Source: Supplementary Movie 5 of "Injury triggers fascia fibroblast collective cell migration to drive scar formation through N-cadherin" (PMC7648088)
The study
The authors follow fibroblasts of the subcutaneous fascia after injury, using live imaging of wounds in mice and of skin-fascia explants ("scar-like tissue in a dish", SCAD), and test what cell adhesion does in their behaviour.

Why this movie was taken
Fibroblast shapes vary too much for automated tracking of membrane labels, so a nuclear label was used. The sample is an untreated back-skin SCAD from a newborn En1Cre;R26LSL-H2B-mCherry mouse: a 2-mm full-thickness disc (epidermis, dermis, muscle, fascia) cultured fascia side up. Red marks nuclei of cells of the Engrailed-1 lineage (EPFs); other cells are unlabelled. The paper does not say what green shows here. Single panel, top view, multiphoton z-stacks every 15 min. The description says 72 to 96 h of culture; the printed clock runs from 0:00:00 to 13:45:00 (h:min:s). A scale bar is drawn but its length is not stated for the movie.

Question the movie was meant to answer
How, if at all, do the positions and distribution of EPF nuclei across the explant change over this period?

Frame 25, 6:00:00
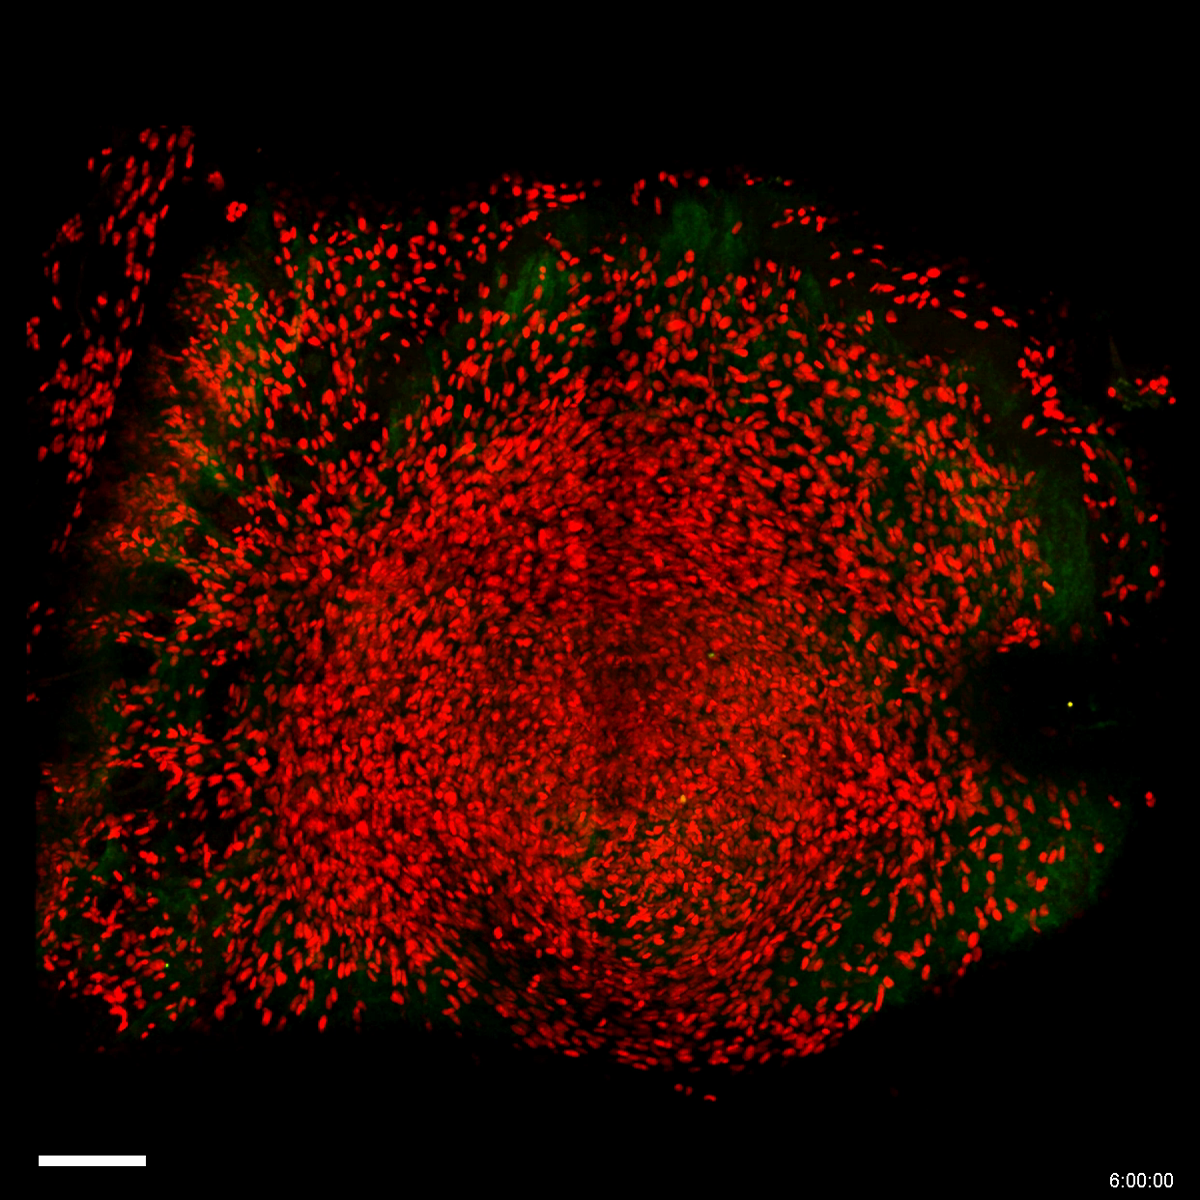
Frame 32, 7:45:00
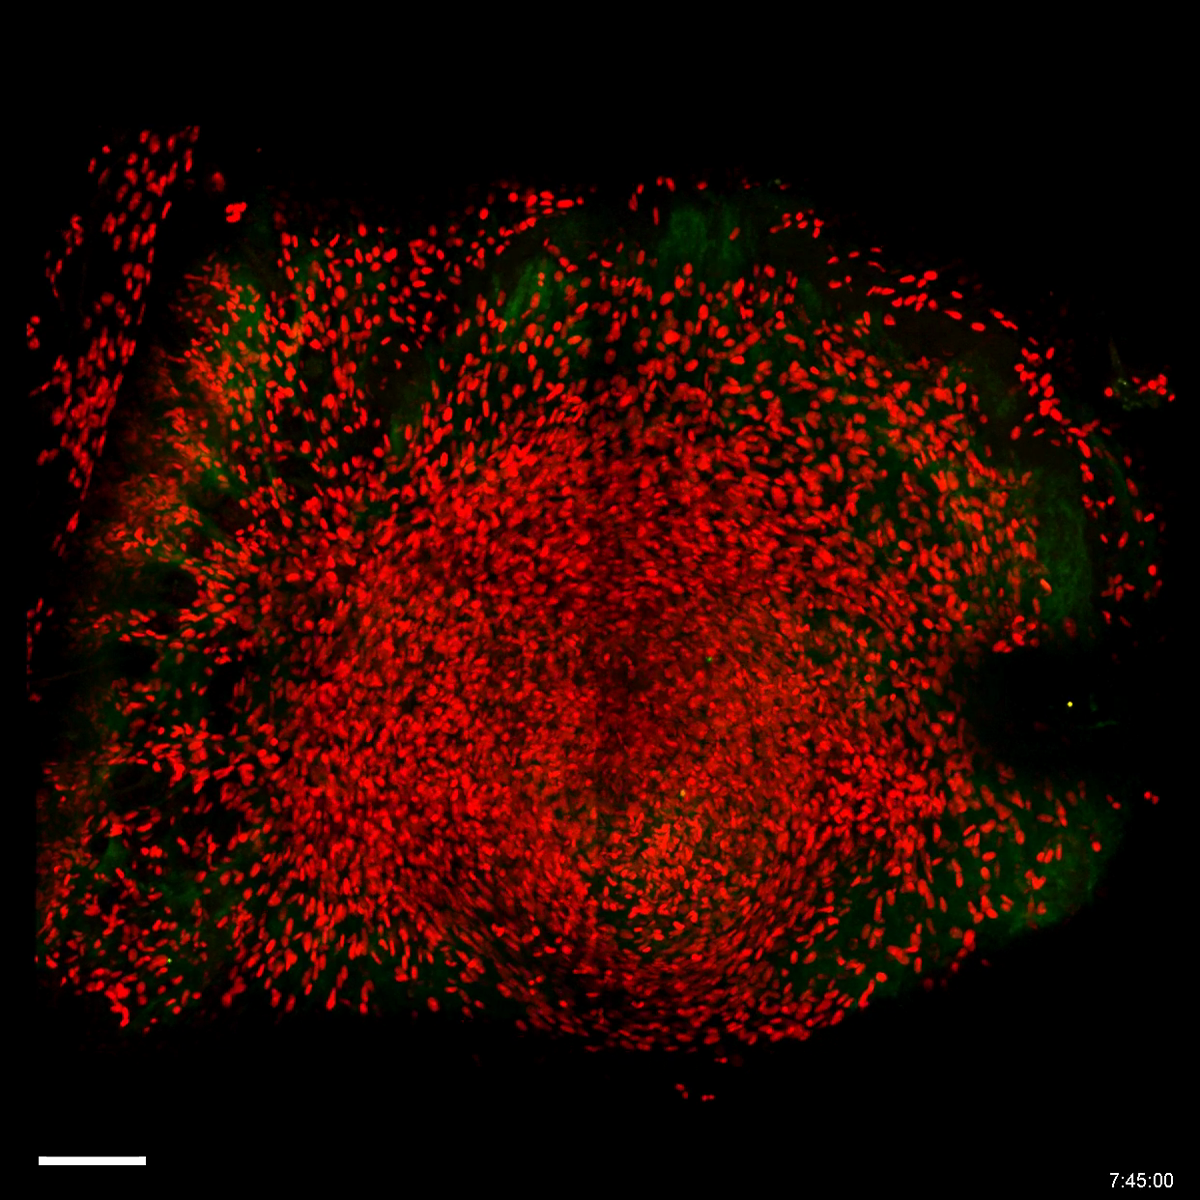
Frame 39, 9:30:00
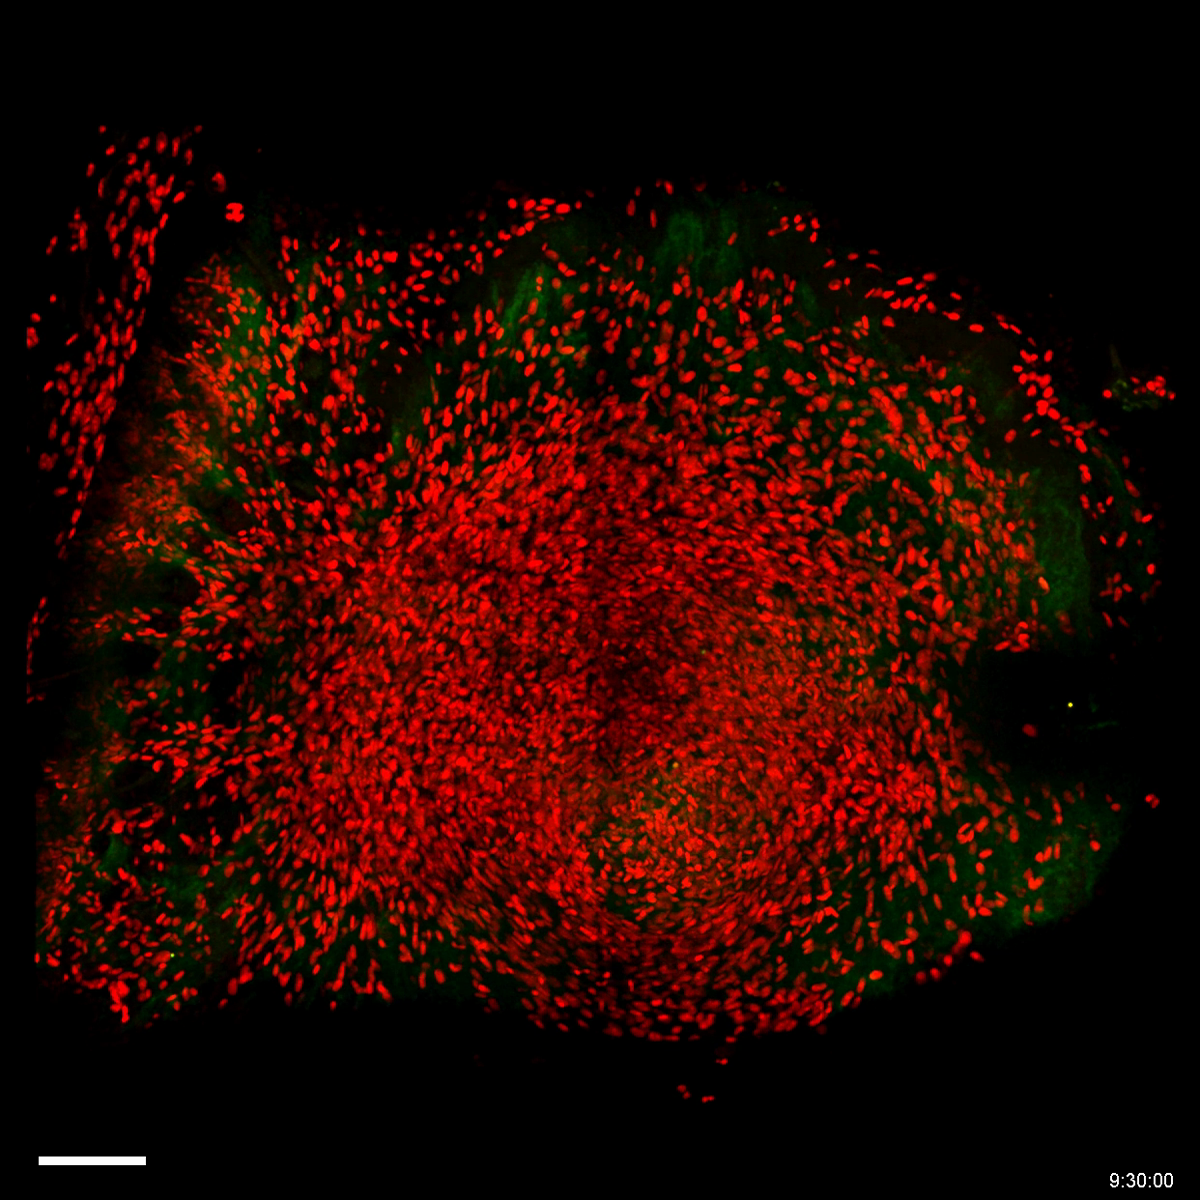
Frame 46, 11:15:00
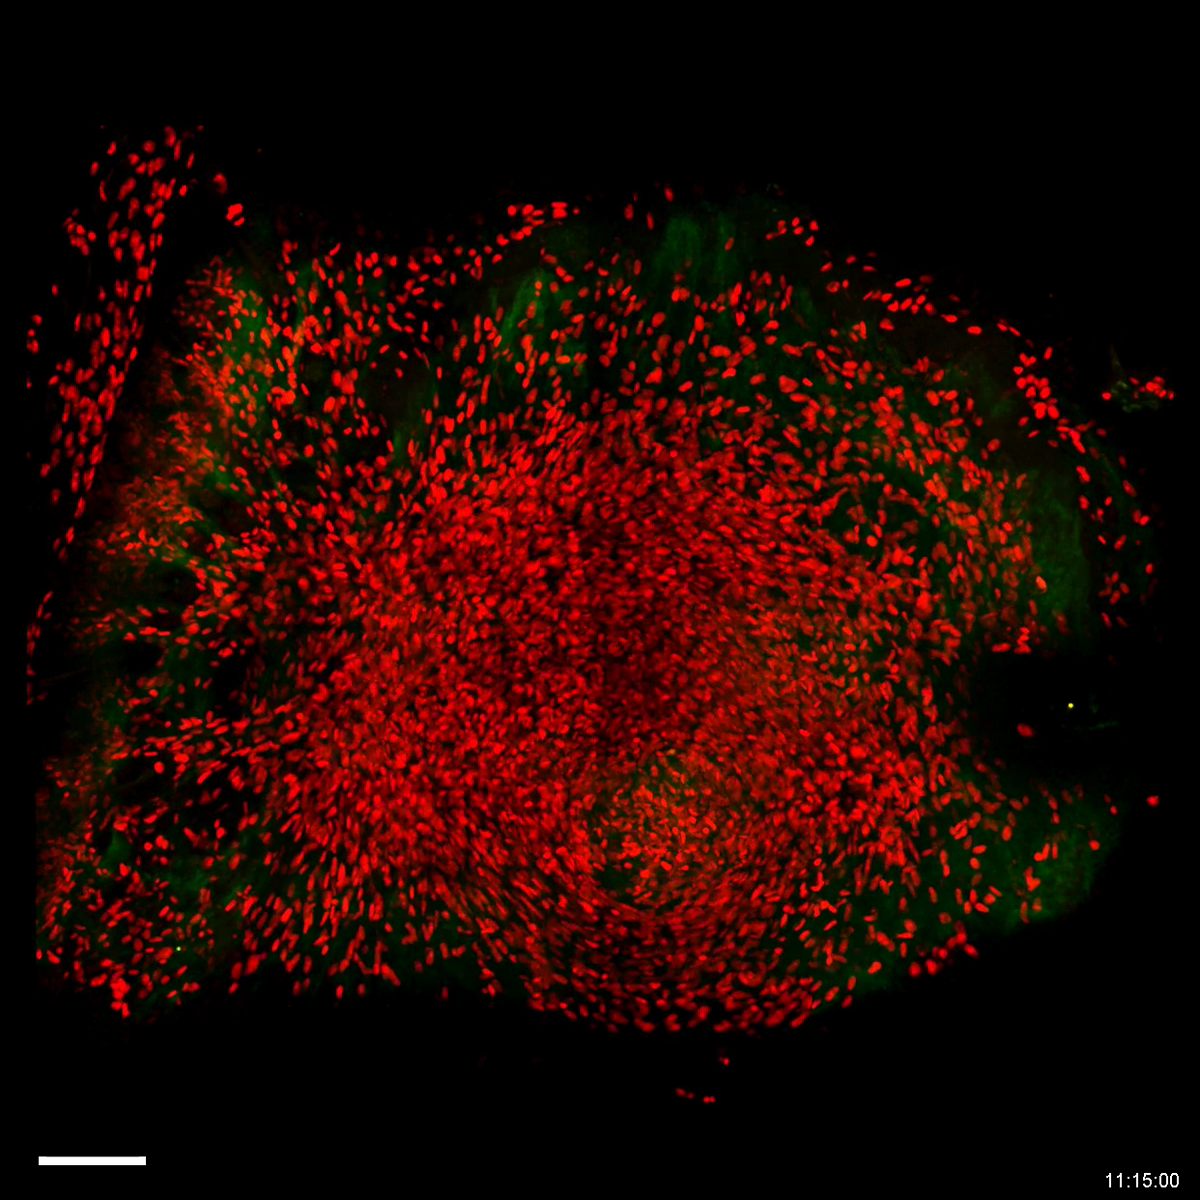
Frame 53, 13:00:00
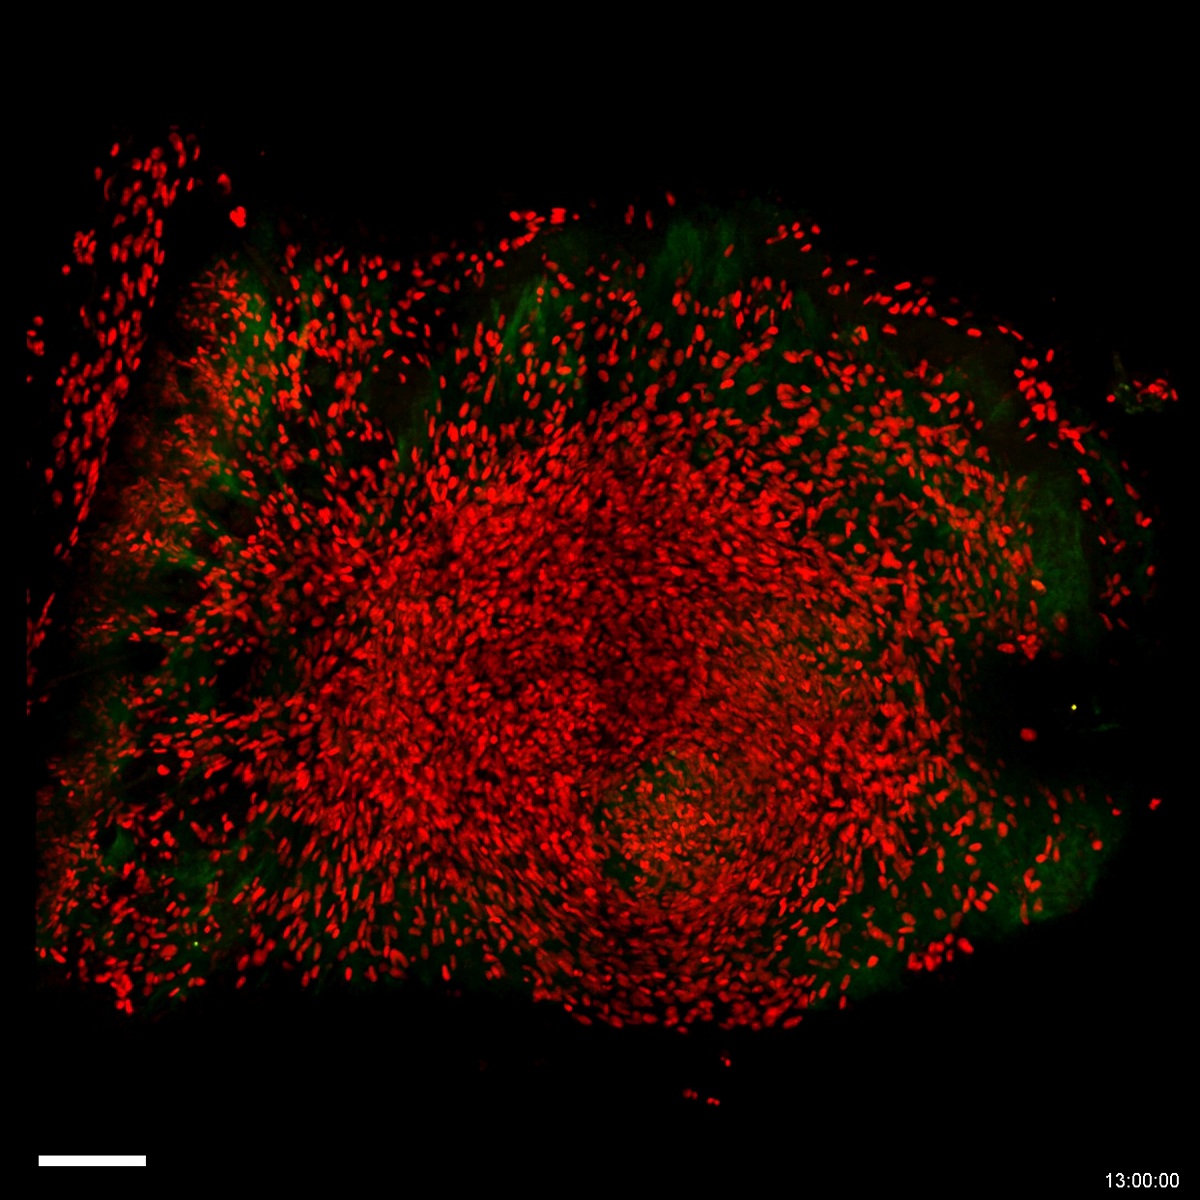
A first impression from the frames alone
A local, self-limiting surge of the lower core interrupts otherwise smooth convergence. Seen: the patch is nearly still for about six hours and creeps until 8:45. It then surges around 9:00-9:15 and fades over roughly the next hour, ending about two nuclear lengths nearer the middle. The rim does not jump, and the facing upper flank nearly stops, so this is not a stage jolt. Inference: a stick-slip or threshold event inside a slowly contracting sheet. A matrix tether may fail, the layer may buckle out of plane, or a secondary condensation may be captured by the main one. Steady fibroblast crawling would not predict a sudden block movement.

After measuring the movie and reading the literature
A block of scarring tissue suddenly lurches inward
In one skin explant forming a scar, a block of fibroblast-rich tissue sat almost still for six hours, crept faster, lurched inward within about half an hour and then slowed again; a held attachment giving way would explain it, but this was not tested.

Skin explants cultured fascia side up contract as fibroblasts of the Engrailed lineage gather into a central mass, which the source paper describes as collective migration. The first reader noticed that one part of the mass did not move smoothly.

That is right, for one event in one explant. A patch in the lower middle moved less than a pixel net in six hours while other parts converged. It then crept faster, jumped about 10 pixels between 9:00 and 9:15, and slowed over the next hour, roughly exponentially with a time constant of 34 minutes. It moved 34 pixels over frames 36-43, two to three nuclear lengths. Tissue ahead was compressed, the facing flank was briefly pushed back and tissue behind was stretched; the rim did not move. The curve is not perfect: the creep dips once, the decay has a shoulder, and the first hour of the movie also holds strong local motion that declines.

The cause is untested. I favour a mechanical release in tissue under tension, at about 55%, because slow creep, a sudden yield and relaxation fit it well. No failed attachment is seen, and the lobe's outer edge recedes gradually, which speaks against sudden peeling there. Folding out of the plane remains open: the companion rendering shows the patch edge sharpening into a ledge, but I could not calibrate its camera. An active burst is less likely but not excluded.

One of one other untreated explants (Movie 4) has comparable build-up and decay, at two sites picked because they ranked highest; one has a poorly matched peak and the other builds gradually. The N-cadherin-inhibited explant has one smaller jump, so the behaviour cannot be called N-cadherin dependent. The one oral explant shows none above the measurement floor. One explant per condition permits no comparison.

The paper already holds the trace. Fig. 3i has a velocity peak near 9.3 h, another near 11.75 h and a bump near 2 h, described as 'periodic shrivelling and relaxation'. All three times recur in my whole-field speed, so the curve probably comes from this recording, although the legend does not say so. Subtracting rim motion removes the later peak and the bump, about to baseline, and leaves the 9 h peak. On that reading the curve shows one local slip plus two sample jolts, not a rhythm.

Fibroblast-loaded gels cut free by hand recoil fast and then slowly (PMC6650198). What is left as new is a spontaneous, local version in living fascia. The z-stacks, labelled collagen, faster imaging and a laser cut would decide it.

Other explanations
1. Out-of-plane fold or buckling of the dome, alone: about 25%; may accompany release. For: in Movie 6 the patch edge becomes a sharper ledge over frames 36-42, and a bright speck moves about 12 px sideways on screen with little net vertical shift. Against: mostly coherent translation in the top view. The camera was not calibrated, so this stays open.
2. Active burst of collective migration: about 15%. For: the paper reports swarms of varying speed; motion continues afterwards. Against: no reversal in the patch, tissue ahead pushed backwards, no rise in speed outside the core.
3. Capture of a secondary condensation by the main mass: about 4%; describes the outcome rather than a trigger.
4. Stage, tile, focus or compression artefact: about 1%. Known jolts move the rim; this does not.

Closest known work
Nearest opened: PMC6650198 (keyword passages): anchored fibroblast-collagen matrices released by hand recoil fast within about 10 min, then slowly. Same: fibroblast tension shows as two-phase recoil on release. Left as new: a spontaneous, local, accelerating slip in a living skin-fascia explant, and that it underlies a published velocity peak.
PMC7648088 (source, opened): plots the spike; no localisation.
Not opened, abstract openings only: PMC6018151 (contractile actomyosin sheets buckle spontaneously), PMC13274700 (fibroblast sheets contract on detachment), PMC8396603 (fascia mobilisation review).
Seven searches of open-access titles and abstracts found no such event in a fascia explant; that is limited coverage.

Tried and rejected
Brightness or codec step at frame 37: similar steps at 13, 25 and 49 without a surge. Global drift: rim static at the surge. First multi-movie run returned no output; a smaller one worked. Depth from Movie 6: speck tracked, camera not calibrated, no depth claim; its track after frame 46 jumps and was not used. Lobe-edge curve: search capped at y 1055, so the early flat part is meaningless. Oral movie: whole-pixel matching, so only large slips are excluded. Movie 4: a third site has one isolated 15-px step with correlation 0.38, treated as unreliable; the late downward step at 47-48 appears at all three sites and is treated as common motion. Micrometre scale not used.

